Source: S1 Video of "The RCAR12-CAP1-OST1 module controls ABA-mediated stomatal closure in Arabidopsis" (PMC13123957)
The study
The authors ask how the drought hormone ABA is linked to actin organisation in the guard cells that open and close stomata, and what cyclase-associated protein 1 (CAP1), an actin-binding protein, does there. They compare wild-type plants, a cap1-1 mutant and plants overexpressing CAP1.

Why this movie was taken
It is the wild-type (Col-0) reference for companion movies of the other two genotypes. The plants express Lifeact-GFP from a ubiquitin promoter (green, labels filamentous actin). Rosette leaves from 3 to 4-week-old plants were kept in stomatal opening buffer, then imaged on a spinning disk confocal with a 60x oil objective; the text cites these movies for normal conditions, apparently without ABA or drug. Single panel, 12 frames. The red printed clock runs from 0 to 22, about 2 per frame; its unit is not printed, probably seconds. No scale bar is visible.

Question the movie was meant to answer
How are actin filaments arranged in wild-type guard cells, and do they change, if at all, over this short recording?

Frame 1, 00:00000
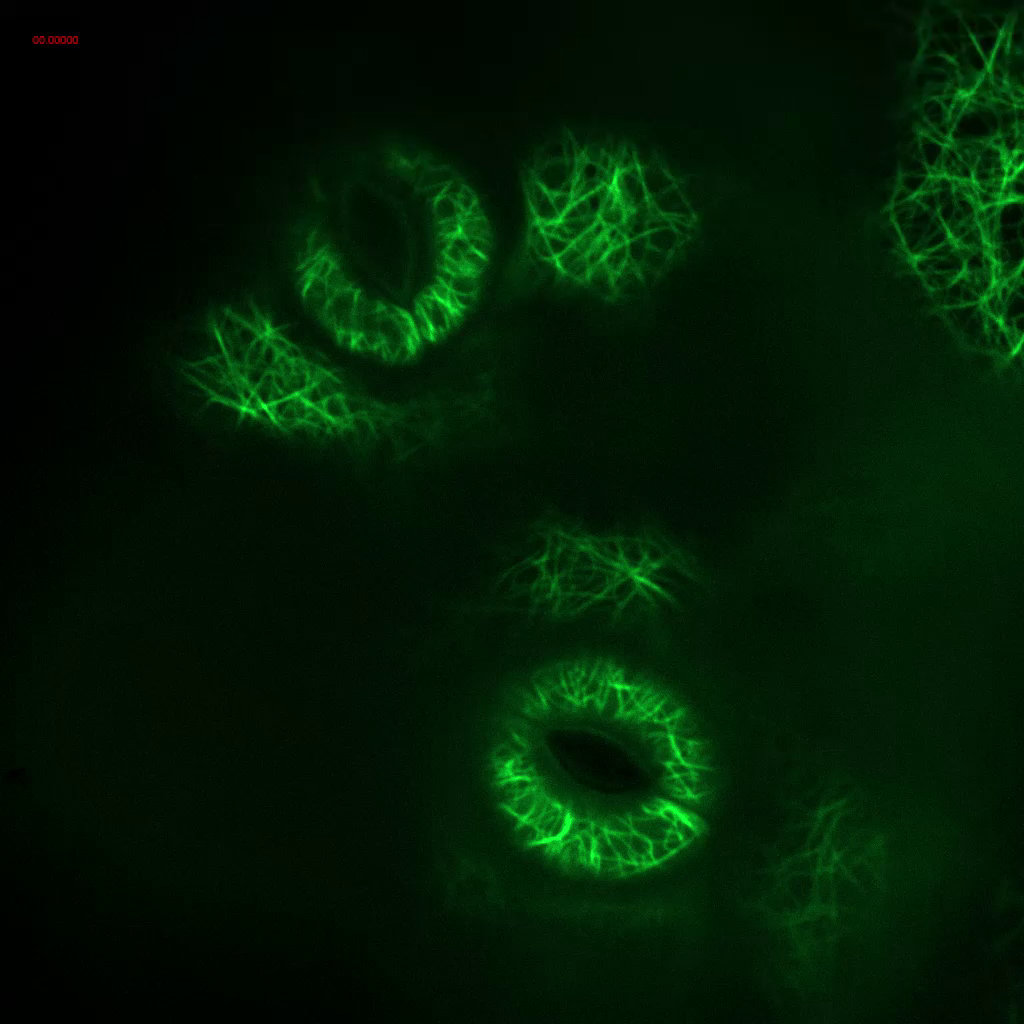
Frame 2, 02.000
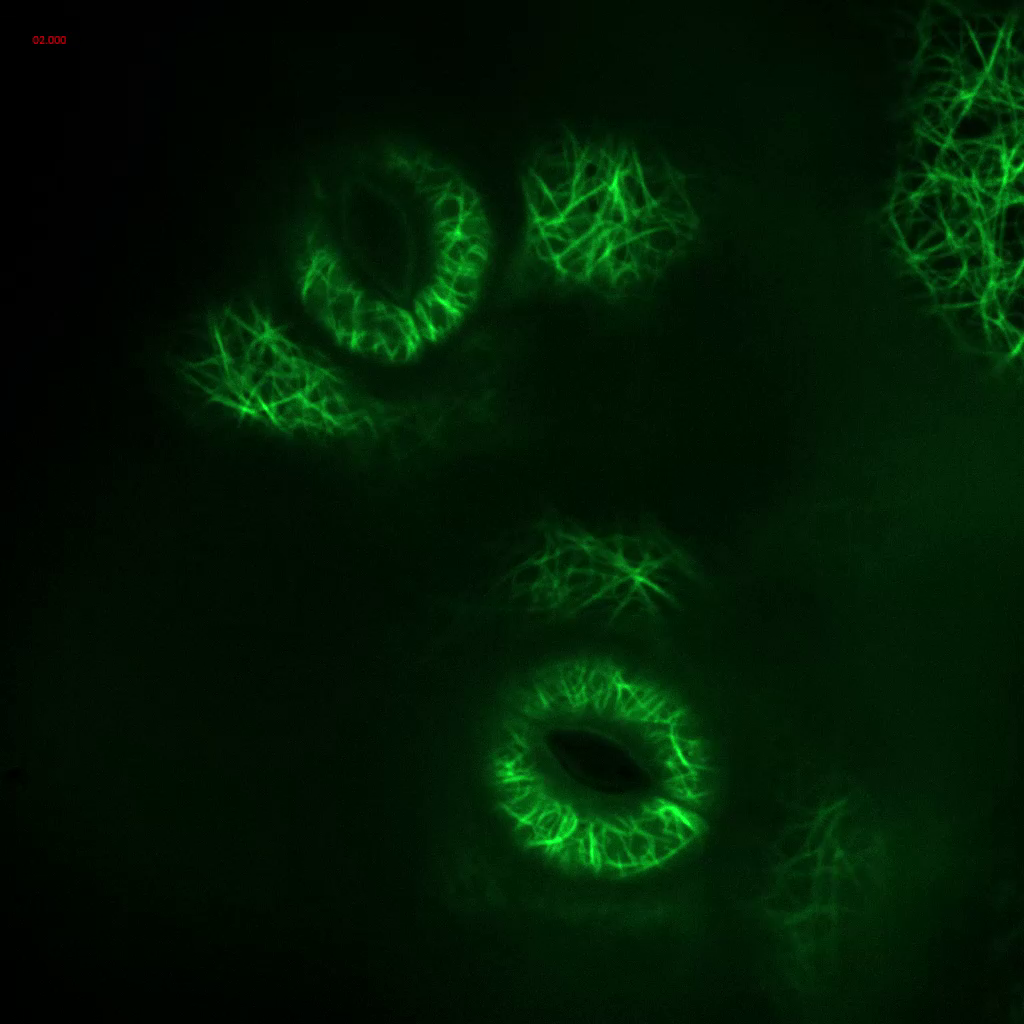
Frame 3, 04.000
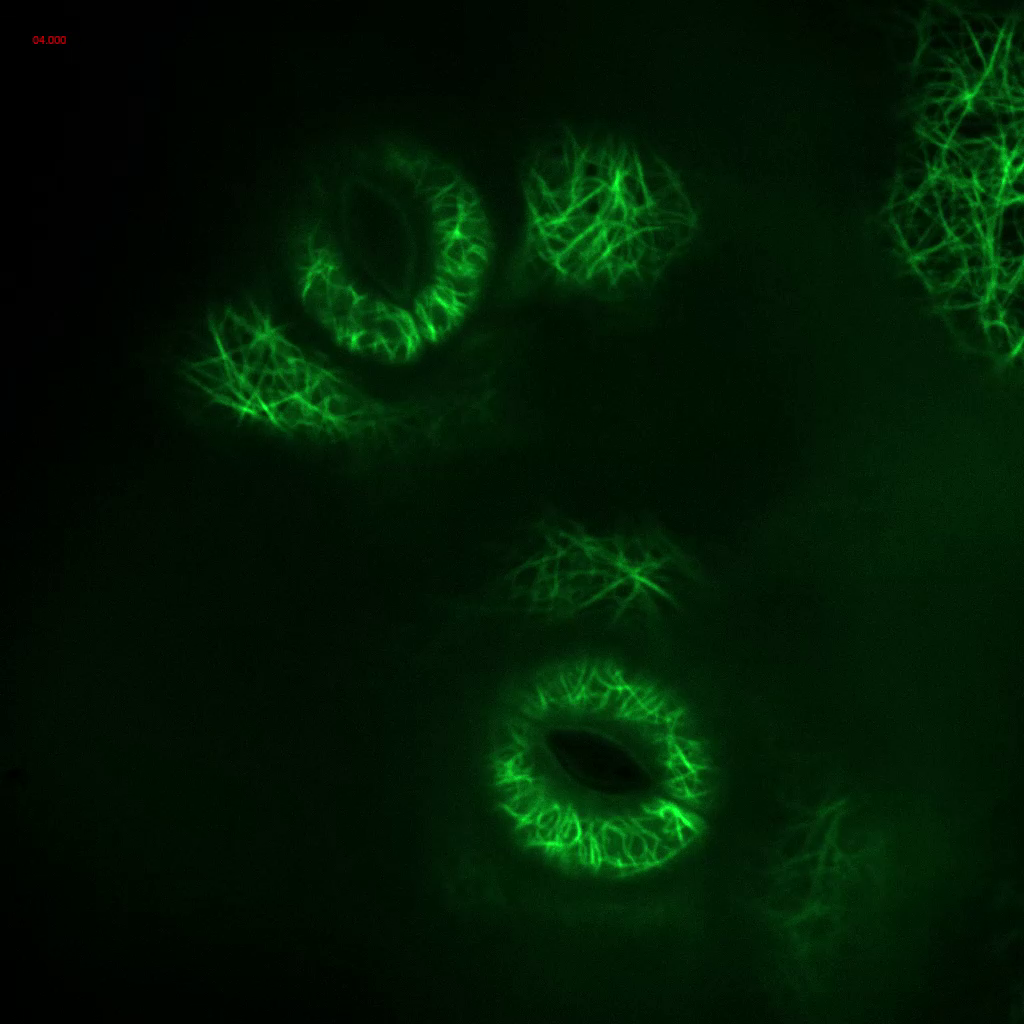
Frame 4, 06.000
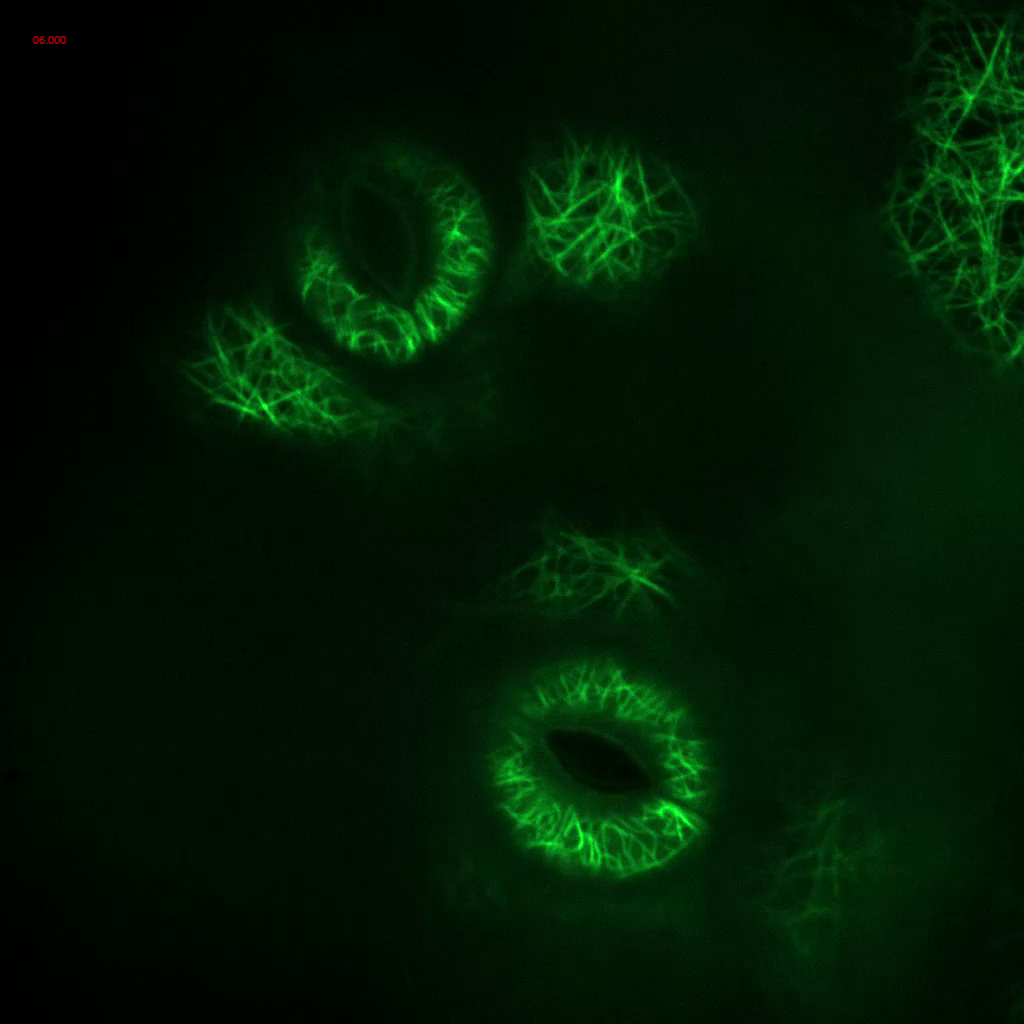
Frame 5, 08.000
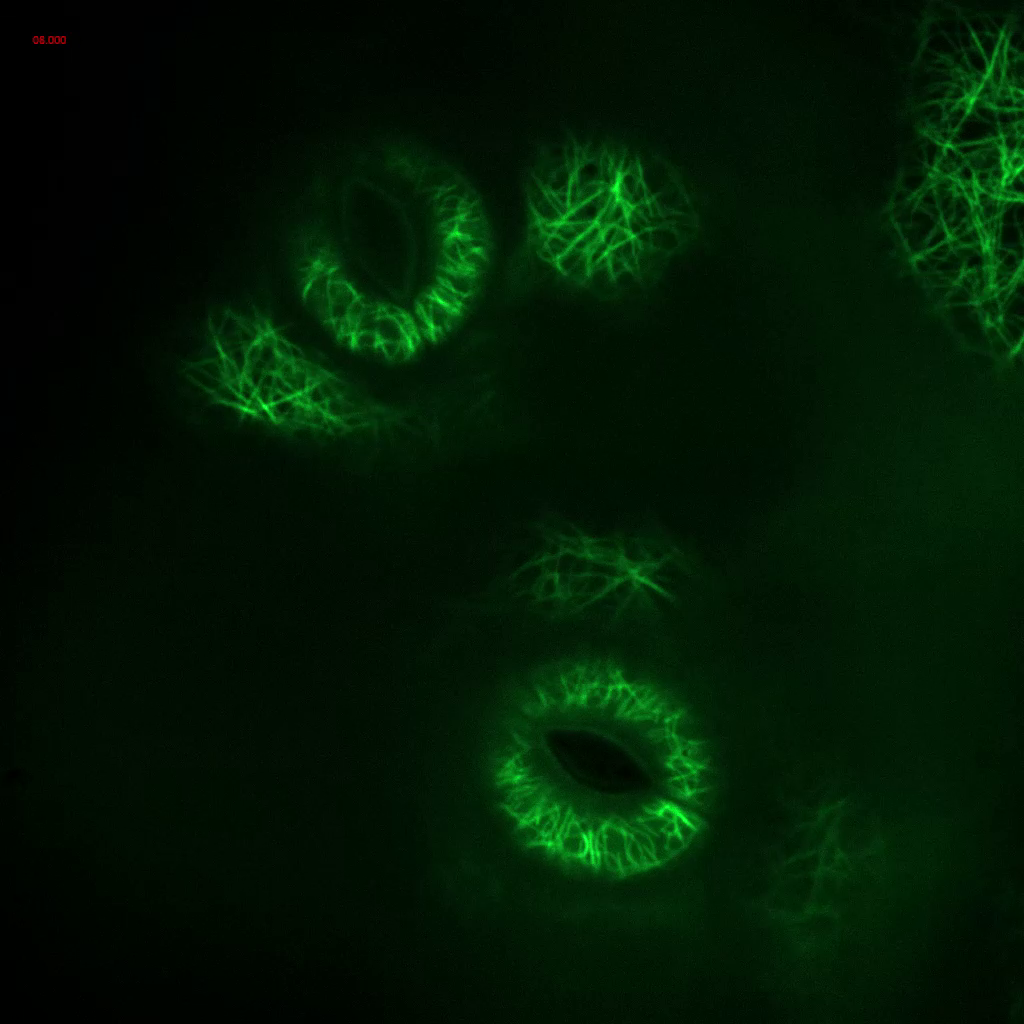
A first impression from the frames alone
Guard cells keep a radial array although its fine pattern decays about as fast as the disordered pavement mesh. Seen: the cross-cell orientation is present in every frame, while individual strands split, merge and disappear. The earlier measurement put the decay of fine pattern in the lower stoma's guard cells close to that of pavement cells; the upper stoma kept its pattern somewhat longer. Inference: radial order is not simply a set of stable cables but is renewed, perhaps by orientation-biased severing, bundling or nucleation. Earlier work reports preferential severing of lengthwise filaments and bundling of radial ones in open stomata, which would be a suitable selection rule. Caveat: focus drift also lowers correlation, and unequally between cells.

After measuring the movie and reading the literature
Stomatal actin stays radial while strands turn over
In the two wild-type leaf pores filmed, part of the fine actin pattern changes within about 20 seconds at a rate inside the range of neighbouring cells, yet the cross-cell layout stays, apparently because cross-cell strands both appear more often and, less certainly, last longer than lengthwise ones.

Guard cells bound the leaf pore, and in open pores their actin runs across the cell. The first reader said this layout persists while its fine strands change about as fast as in unordered pavement cells. In the one wild-type field that holds for both stomata with a qualification. Radial order is positive in 12 of 12 frames in 2 of 2 stomata (0.34, 0.42) and between -0.15 and 0.11 in 5 of 5 pavement patches. Fine-pattern decay times are 26 and 43 s against 19-69 s in pavement; the upper stoma is slower than the three sharper patches. In the other movies 2 of 6 pavement patches score as high in pseudo-radial order as some guard cells, so that index is not a cell-type marker.

Two things counted against a clean reading. Focus contributes: in the upper stoma the last frame resembles the first better than a middle frame does, though in the lower stoma the reverse is true and a focus term barely changes the fits. And radial strands do not reliably last longer: chance-corrected persistence favours them in sign in 5 of 5 stomata, significantly in 3 of 5 at 8 s and in 1 of 5 at 16 s.

Is order renewed or retained? Both, as far as this can show. New ridge area after 16 s is 33-43% in wild type and 57-58% in two OE-CAP1 stomata, and leans radial (0.49-0.52; 0.56-0.64; chance 0.33), unlike two pavement patches. When anything within 3 px of an earlier similar strand is excluded, 4 of 4 stomata stay above chance; within 5 px, 3 of 4, the upper wild-type dropping to chance. So sideways movement explains part of it. Survivors are more radial than newcomers in 5 of 5. About half of the wild-type pattern survives the clip, so complete renewal is not seen. Noise is excluded by near-static cap1-1 guard cells (0.93-0.95 at 18 s).

Cause is untested here. The likely one is published: in open stomata new filaments are mostly radial, lengthwise ones are severed most and radial ones bundled most (PMC6600335). The source paper classifies radial arrays and claims stability differences, but in the text and figures opened plots stills only.

What is left as new is a whole-pattern turnover measure, and a lead that order is similar in 7 of 7 stomata while decay time spans 10 s to over 300 s across three genotypes, one field each.

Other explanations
1. Focus drift as the main cause of apparent turnover: 0.1. For: lower-stoma contrast falls 37%; in the upper stoma frame 12 matches frame 1 better than frame 9 does. Against: the lower stoma regains contrast but not pattern; OE-CAP1 frames 1-10 decay at steady contrast; strands visibly split and merge.
2. Mostly retained radial strands with minor turnover in wild type: 0.35. For: correlation 0.50-0.68 at 18 s; survivors are the more radial. Against: 33-43% of ridge area is new at 16 s and leans radial.
3. Sideways movement of old strands counted as new: 0.35 as a contributor. For: wild-type radial share falls from 0.51 and 0.47 to 0.41 and 0.36 when 5 px neighbours are excluded. Against: 3 of 4 stomata stay above chance.
4. Measurement noise: 0.03. cap1-1 guard cells keep 0.93-0.95 at 18 s in the same pipeline.
5. Cell shape and focal-edge clipping favour short cross-cell strands: 0.2 as a contributor; not excluded.

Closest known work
PMC6600335 (opened), nearest: in open Arabidopsis stomata 46.8% of newly nucleated filaments are radial and 32.3% longitudinal; longitudinal ones are severed most (0.07 breaks/um/s) and radial ones bundle most (0.008 against about 0.0015 events/um2/min). Same: radial bias at birth and preferential loss of lengthwise strands. Left as new: whole-pattern decay time, pavement cells in the same field, and cap1-1 and OE-CAP1.
PMC12995933 (opened): the same correlation-decay method on pavement cells; no guard cells in passages read.
PMC13071139 (opened): guard-cell turnover by FRAP, lower in fim2; not by angle in passages read.
PMC4944930 (opened): array classes and angle, bundling and density metrics.
PMC8905143 (opened): review of severing and bundling in closure.
PMC13581890 (opened): ADF4-RCAR12 companion; no filament-dynamics measurement found.

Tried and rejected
Raw angle-resolved survival overstated the gap (lower stoma 0.69 against 0.55 at 8 s), because radial strands re-occupy places by chance; a rotated-frame null left the lower stoma non-significant. New strands over 2 s were near chance in part and flicker-prone, so 16 s was used. A check, a first lateral-movement test, gave no output and was replaced by a check. OE-CAP1 pavement b moves between frames and its pavement a mask overlaps a guard-cell ring; neither was used as a pavement comparator.

